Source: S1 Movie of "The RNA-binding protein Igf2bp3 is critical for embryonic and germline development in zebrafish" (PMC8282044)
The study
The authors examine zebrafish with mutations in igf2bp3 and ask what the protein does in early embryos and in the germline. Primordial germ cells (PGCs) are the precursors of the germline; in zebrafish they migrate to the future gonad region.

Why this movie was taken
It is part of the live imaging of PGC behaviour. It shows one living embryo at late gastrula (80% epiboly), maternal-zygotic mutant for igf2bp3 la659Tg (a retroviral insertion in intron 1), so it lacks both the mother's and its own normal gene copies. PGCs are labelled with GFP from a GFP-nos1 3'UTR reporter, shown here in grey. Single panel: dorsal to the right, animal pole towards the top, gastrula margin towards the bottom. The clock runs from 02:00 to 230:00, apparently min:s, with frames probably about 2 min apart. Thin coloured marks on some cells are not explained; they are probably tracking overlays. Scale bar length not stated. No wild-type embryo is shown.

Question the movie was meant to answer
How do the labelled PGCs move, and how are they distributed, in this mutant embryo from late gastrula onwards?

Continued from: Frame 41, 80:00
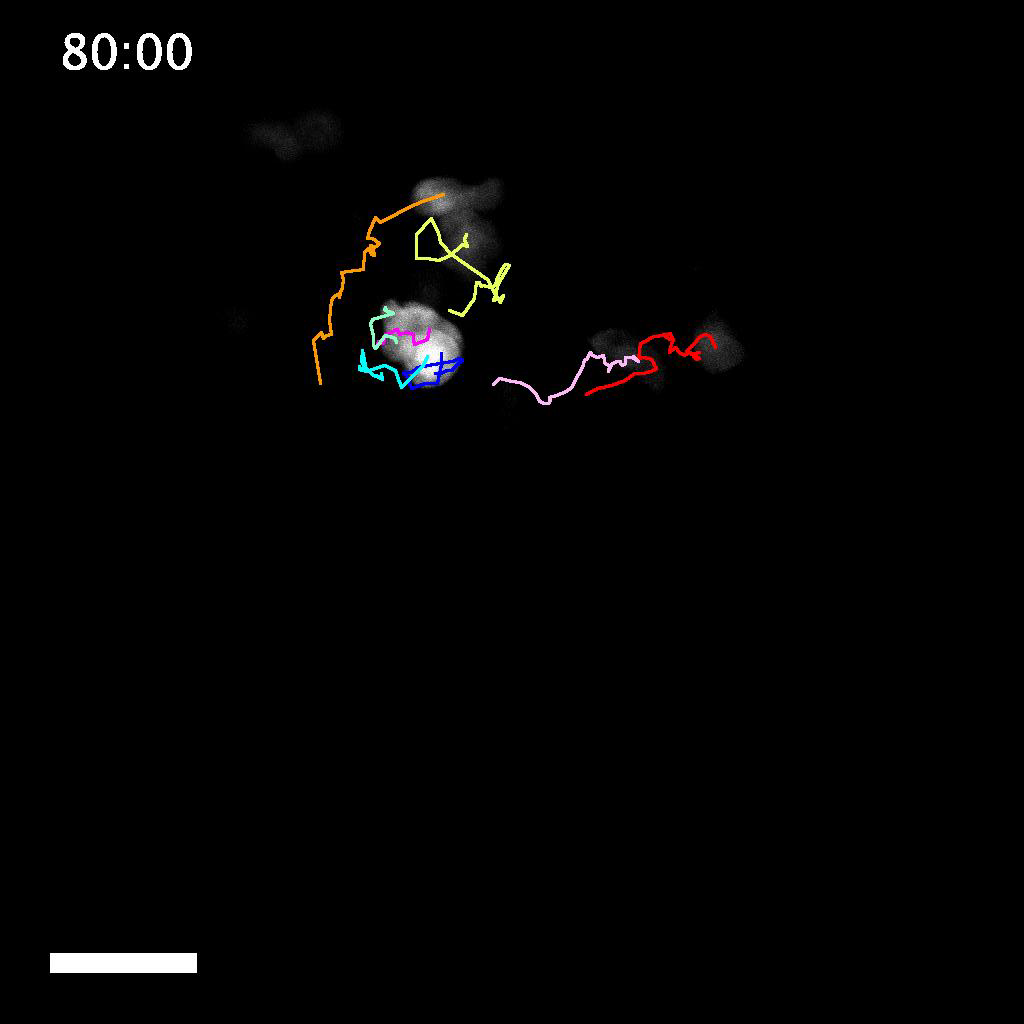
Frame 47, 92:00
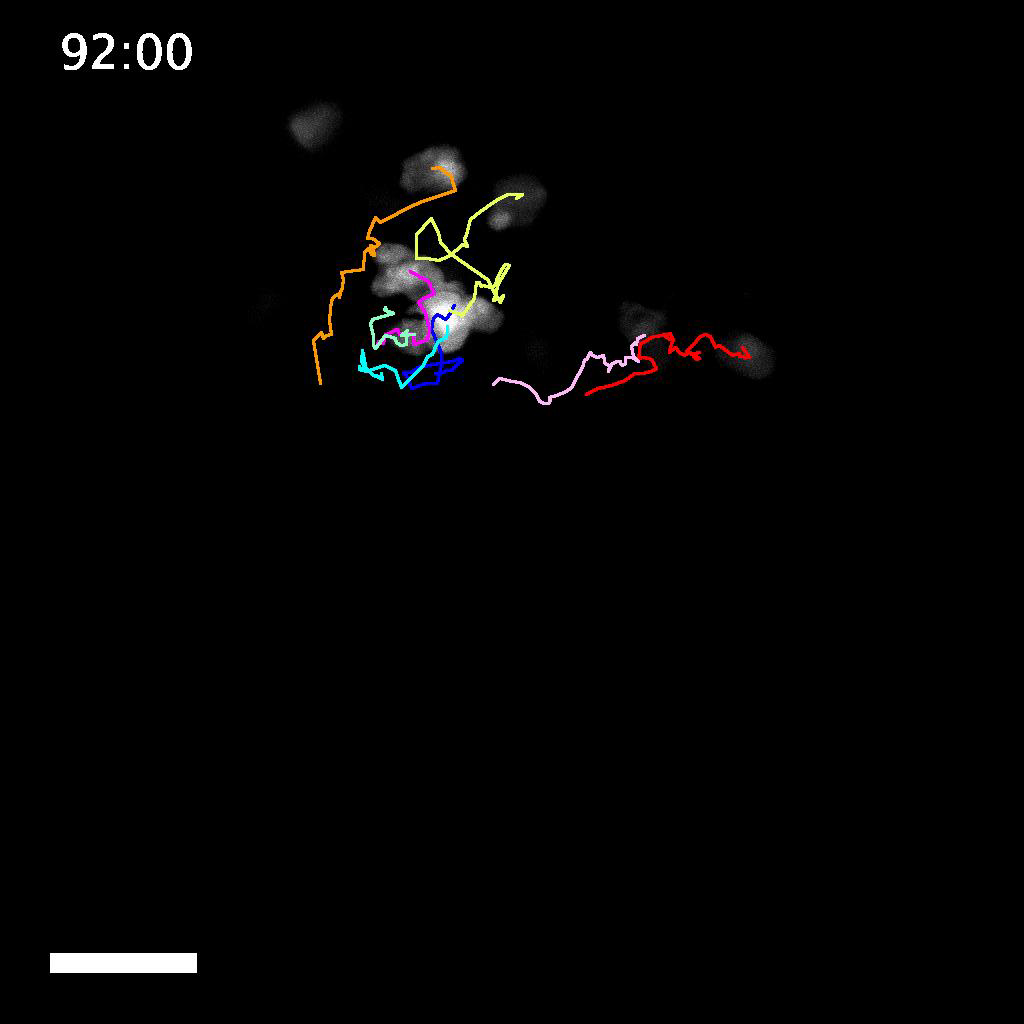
The mutant PGC mass loosens: its contacts hold for minutes but do not fix the cells in place. The mass sprouts an animalward lobe at 82:00, and by 92:00 an elongated, lobed PGC has advanced more than a cell width animalward, while a dimmer one lags on the ventral, marginal side with a gap between. These are probably the two cells tracked from the two-lobed dim body. The daughters apparently remain overlapped in the bright core, where a blunt dorsal lobe appears by 90:00. Renewed polarity probably overcomes weak adhesion, though a change in Cxcl12a guidance is equally possible.

The animalward pair also parts. The former animalward dorsal PGC extends dorsally and is separate by 90:00, whereas the compact PGC rounds up and turns animalward, then ventrally. The dorsalmost PGC resumes dorsal movement, leaving its neighbour behind. Farther animalward and ventrally, the faint two-part signal becomes one compact body, either a contracting PGC or two overlapping ones.

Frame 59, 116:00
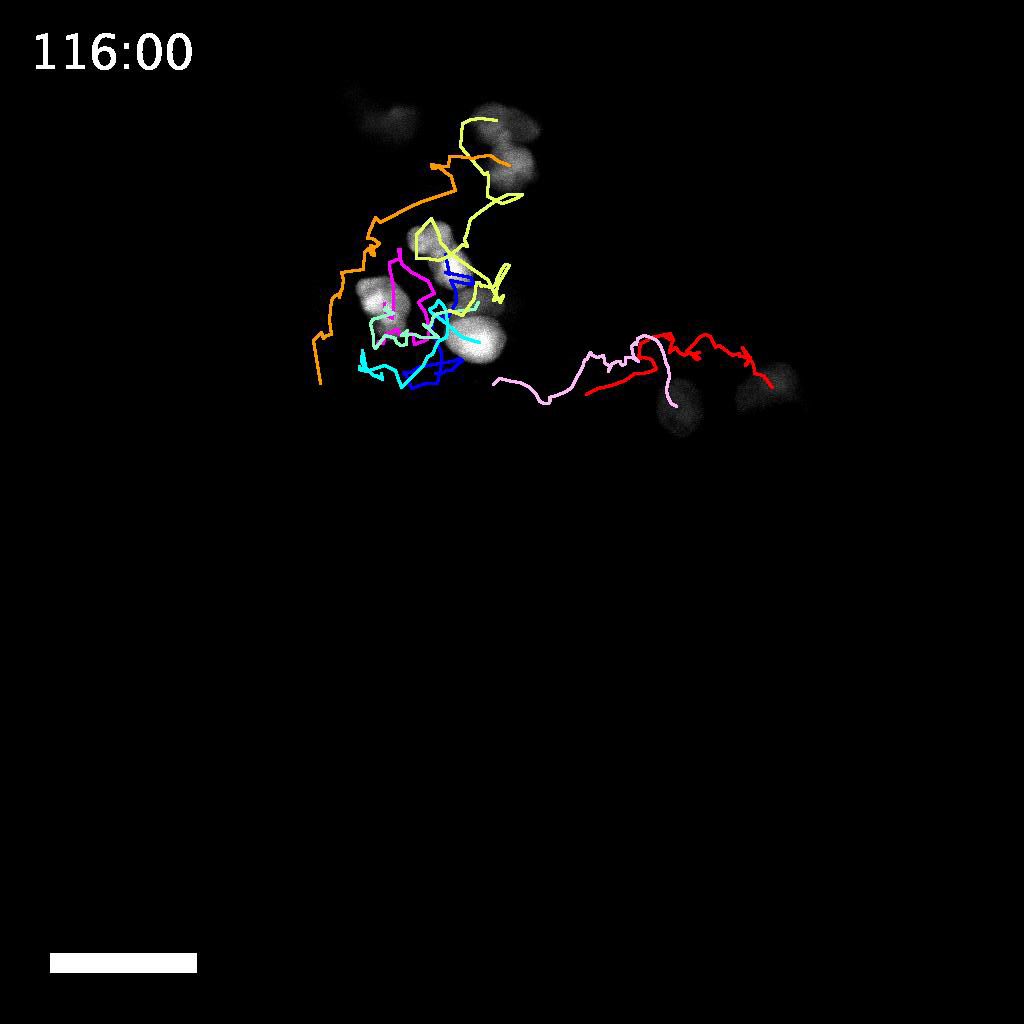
The mutant PGC mass breaks open into separately moving cells, which supports the earlier view that its contacts are transient. The tracks show the two daughters parting: the dorsal daughter elongates animalward, while the ventral one slides past it toward the dorsal and marginal side, becoming a smooth ovoid by 116:00. That could be a pause or early mitotic rounding; only division would decide. The PGC that had crawled animalward reverses from about 100:00, bending marginward and returning to the ventral side, so its escape was brief. Its dim former partner crosses the core dorsally. All four stay within a few cell widths, as expected if a local Cxcl12a domain retains cells that keep repolarising, though this is a guess.

The animalward pair meets again by 96:00, overlaps, then exchanges order: the former dorsal PGC moves animalward while the compact PGC advances dorsally. The two dorsalmost PGCs instead shift marginward, the ventral of the two by over a cell width. These opposing paths argue against drift alone, and the groups remain apart.

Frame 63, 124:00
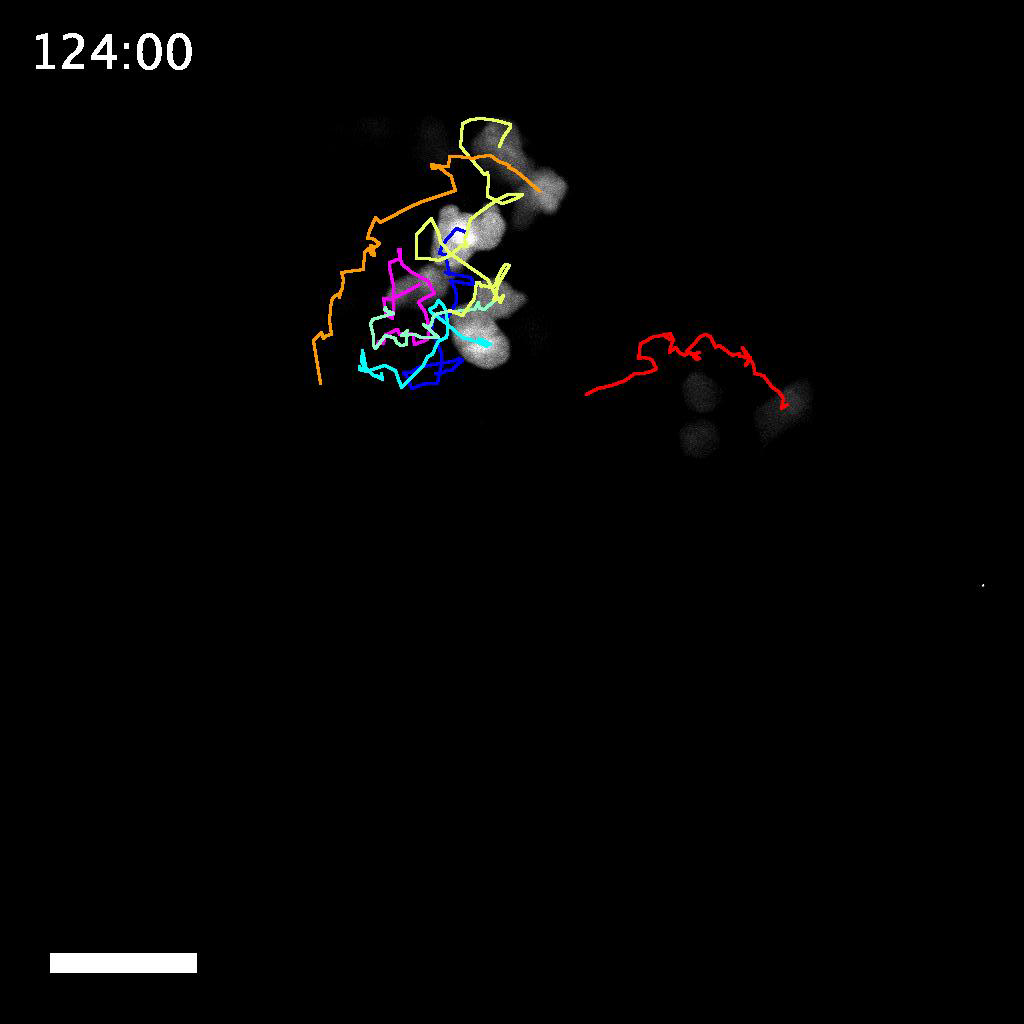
The ventral of the two dorsal PGCs divides, a second mitosis in this mutant. It is an ovoid at 116:00, lengthens toward the margin by 118:00, and at 120:00 is two round cells of similar size and GFP level, aligned along the animal–marginal direction. Their match makes division far likelier than a hidden PGC moving into view. Both stay round through 124:00, so they have not visibly repolarised. Cytokinesis without Igf2bp3 is therefore not a one-off, though the rate cannot be judged.

The ventral daughter of the first division stays compact but not fully spherical and does not divide, so a pause and early mitotic rounding both remain possible. Its sister moves animalward by over half a cell width, with a tapered process at 122:00 that gives way to a broad dorsal lobe, possibly an overlapping PGC. The returned PGC repolarises again, dimming and stretching dorsally toward the group.

In the animalward group, the compact PGC crawls dorsally and marginward while the former dorsal PGC turns back marginward, again favouring individual crawling.

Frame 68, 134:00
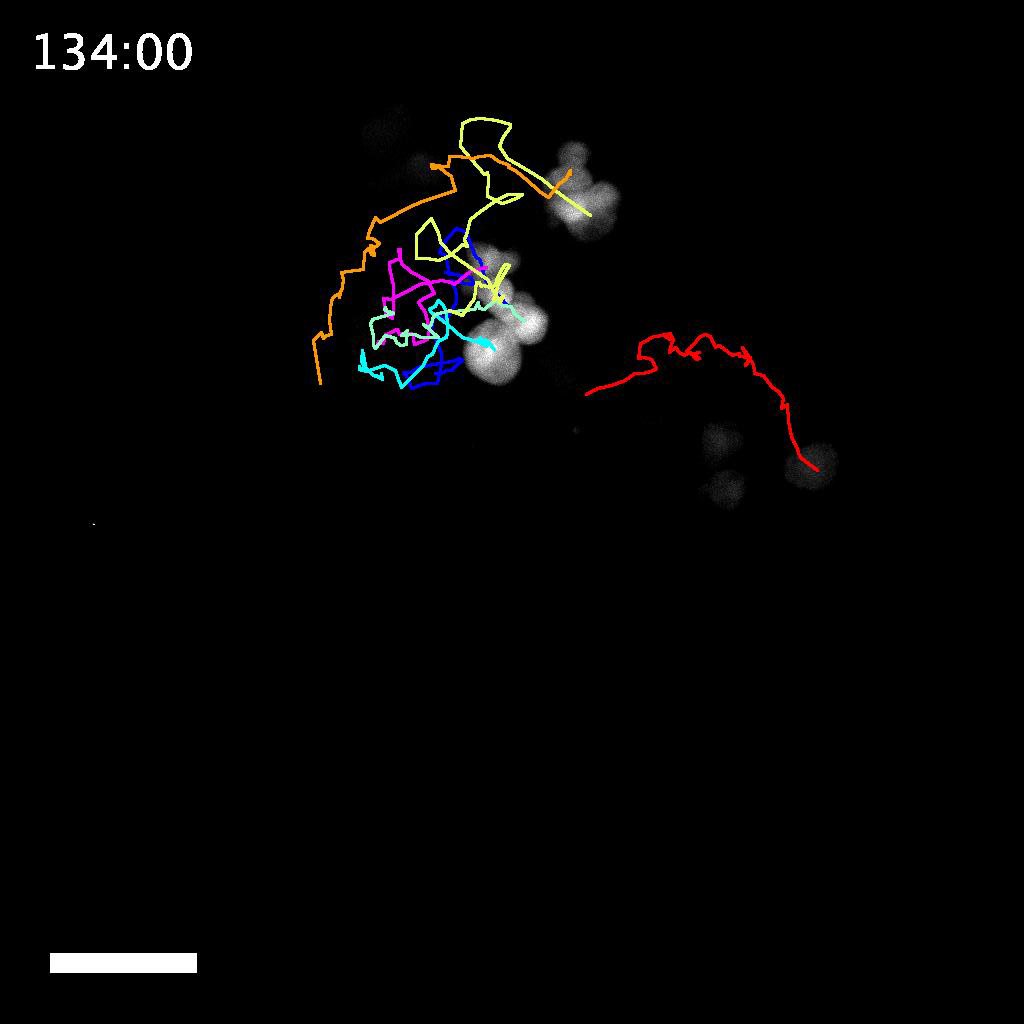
The four ventral mutant PGCs regather after breaking apart, chiefly because the dorsal daughter of the first division reverses. It rounds up at 128:00–130:00, then moves marginward by more than a cell width, while the dim PGC crosses the core dorsally. With the former partner they form a chain against the ventral daughter. The brief bright centre at 132:00 fits overlap during this crossing, not a rise in GFP. The ventral daughter becomes a smooth sphere that barely moves by 134:00, which makes mitotic rounding more likely; division remains unseen.

In the animalward pair, the former dorsal PGC crawls about two cell widths dorsally and marginward, overtaking the compact PGC, which turns animalward and ends with a lobe that way. Contact again permits opposite polarities.

All three dorsal PGCs shift marginward by about a cell width. The new daughters keep their spacing and develop irregular outlines, so shared tissue movement probably carries them as surface activity resumes. The dorsalmost cell shifts similarly, but rounds up after 128:00.

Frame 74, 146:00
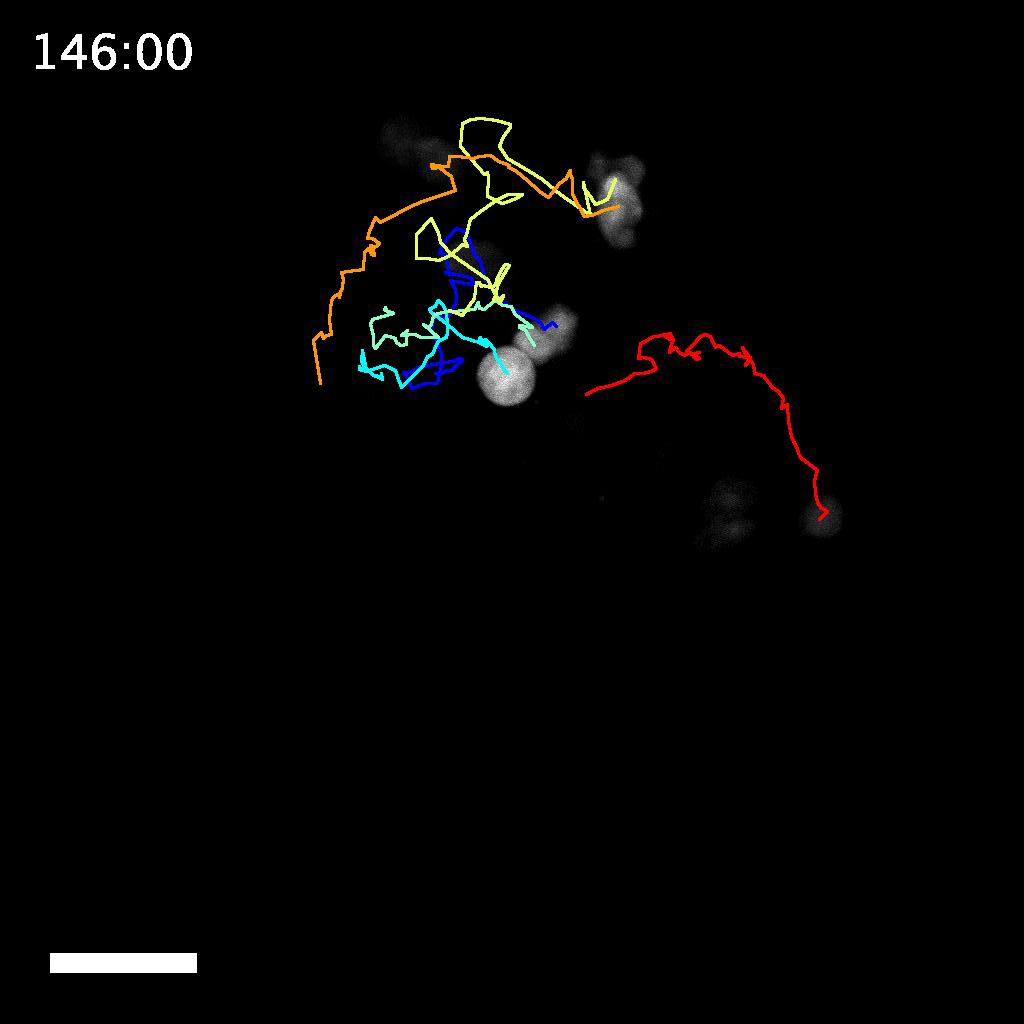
The four ventral mutant PGCs lose their chain because two cells leave by different routes. The animalward one fades steadily from 136:00 to a faint smear and its track ends by 144:00, probably because it moves deeper rather than dies. The middle cell crosses its neighbour by 138:00 and gains about a cell width dorsally; at 144:00 it thrusts a narrow process animalward, then withdraws it by 146:00 without following.

The bright ventral daughter stays a smooth sphere of steady size. It has now been round for about 12 min, close to the roughly 10 min before the first division, so mitosis is likely, although a pause cannot yet be excluded.

The animalward pair swaps order again: the former dorsal PGC turns back animalward while the compact PGC passes marginward, before both edge dorsally.

All three dorsal PGCs move marginward by about a cell width. A tiny GFP-positive speck, presumably passive, shifts at least as far, favouring tissue movement or drift over crawling there.

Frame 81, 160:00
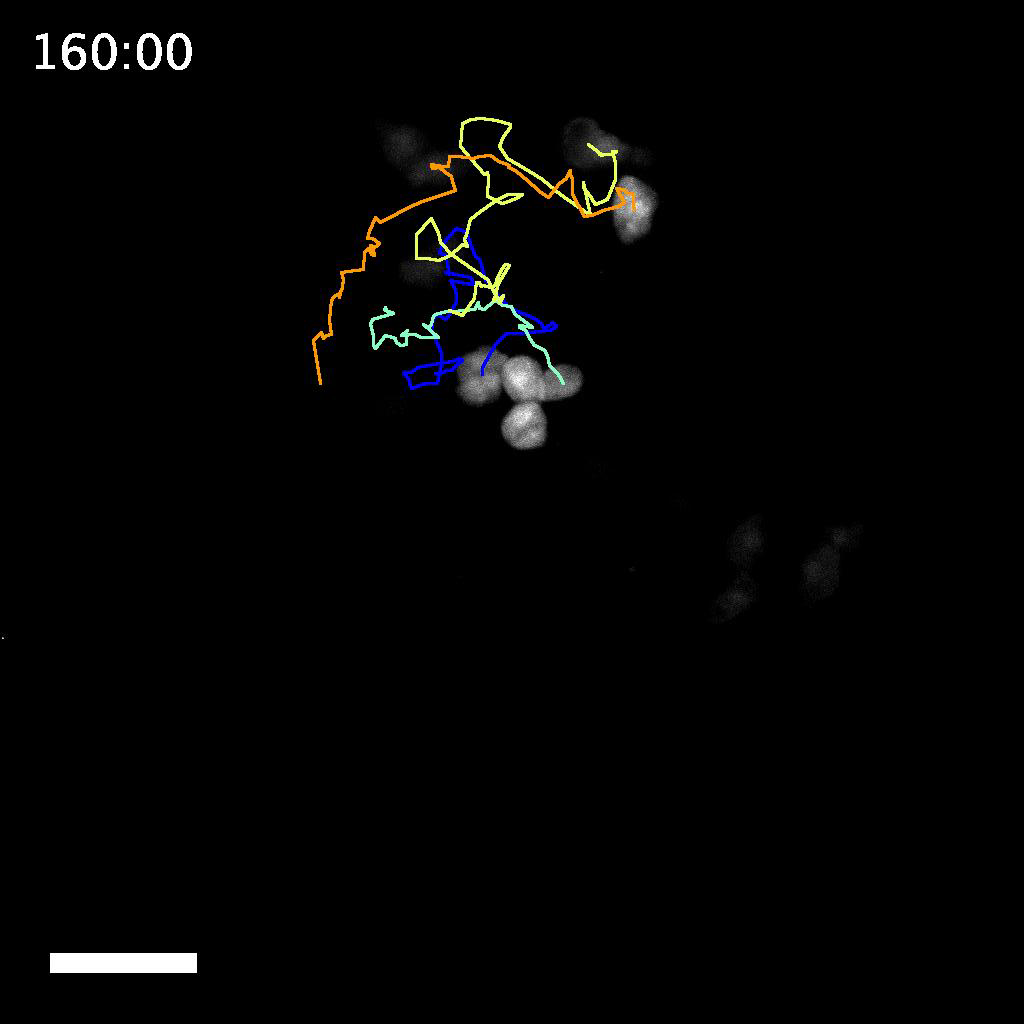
The bright ventral daughter of the first division now divides, so its smooth rounding was entry into mitosis. It is a sphere at 148:00 and two equally bright round cells at 150:00, about 124 min after its own birth. Its track runs through the packed mass, where cells could be confused, but size supports the identity: the spheres before the two divisions differ in diameter by about a fifth, and so do this sphere and its daughters, as halving of volume without growth predicts. This mutant PGC lineage has therefore probably completed two successive divisions without Igf2bp3, though the normal interval cannot be judged here. The marginal daughter elongates by 156:00 and then shortens, while the animalward one stays round, so surface activity returns unequally.

The neighbouring PGCs split around the new sisters: one crawls ventrally by over a cell width and ends two-lobed, while the other moves dorsally and marginward, leaving all four in contact. The faded PGC probably survives, as a faint body continues ventrally.

In the animalward pair, one cell turns animalward, then ventrally. The dorsal group drifts marginward with the passive speck, but its newer sisters separate and the dorsalmost cell elongates, suggesting added motility.

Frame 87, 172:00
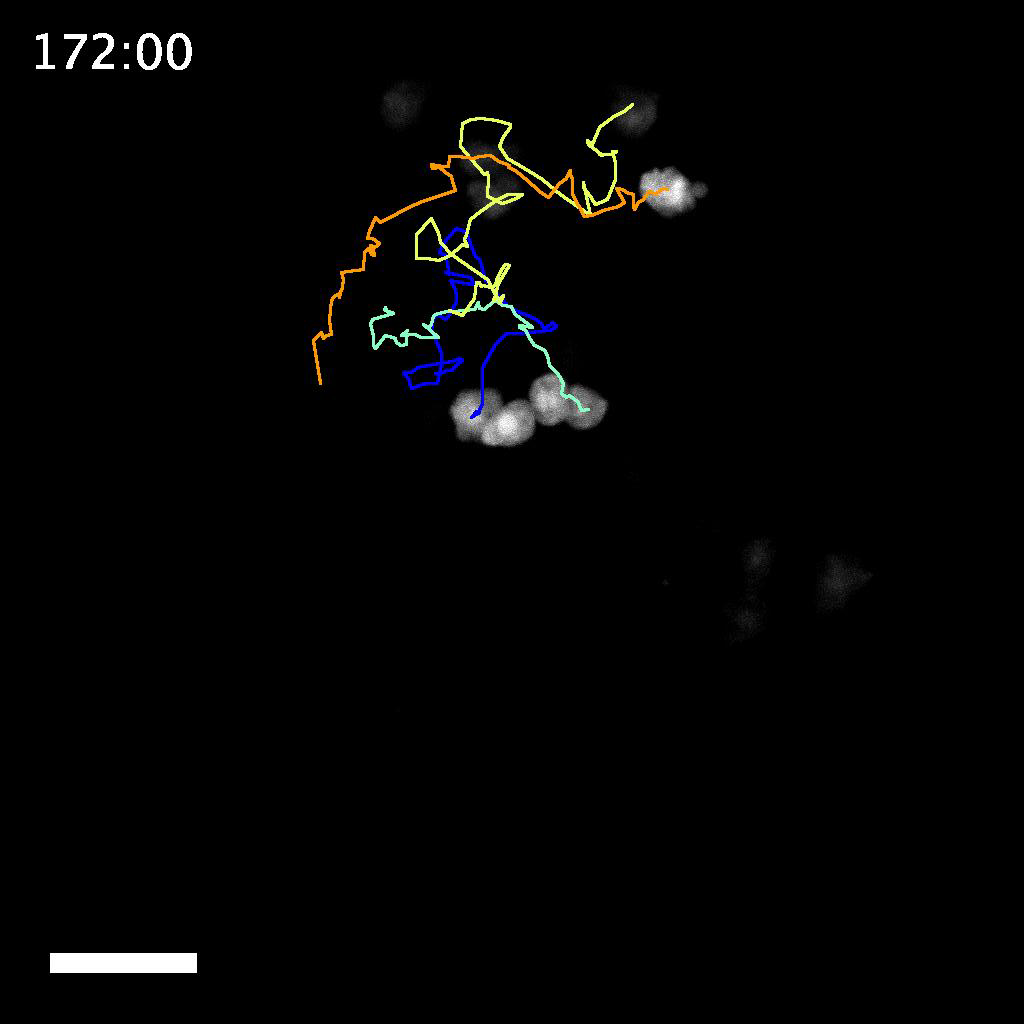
The newborn mutant sisters part as their PGC group rearranges. The marginal sister slides ventrally, its counterpart dorsally, so their axis swings from animal–marginal to mainly dorsoventral. Both stay fairly round, so neighbour contacts and tissue movement may shift them as much as crawling does. The ventral neighbour thrusts a lobe marginward at 162:00, then rounds up by 172:00. The four now form a chain of two pairs, the sisters barely touching.

The faded PGC is clearly still motile: its faint body stretches animalward at 164:00–166:00, then compacts about two cell widths animalward and dorsal, leaving the group and reversing my note that it was continuing ventrally.

The brightest animalward PGC blebs dorsally, then marginward, stretches at 170:00 and contracts, gaining about one cell width dorsally. This fits repeated bleb redirection. Its partner moves animalward and dorsally.

Animalward PGCs move away from the chain while the dorsal three creep marginward and dorsally with the passive speck. Axial extension probably contributes to this spreading, beneath individual crawling.

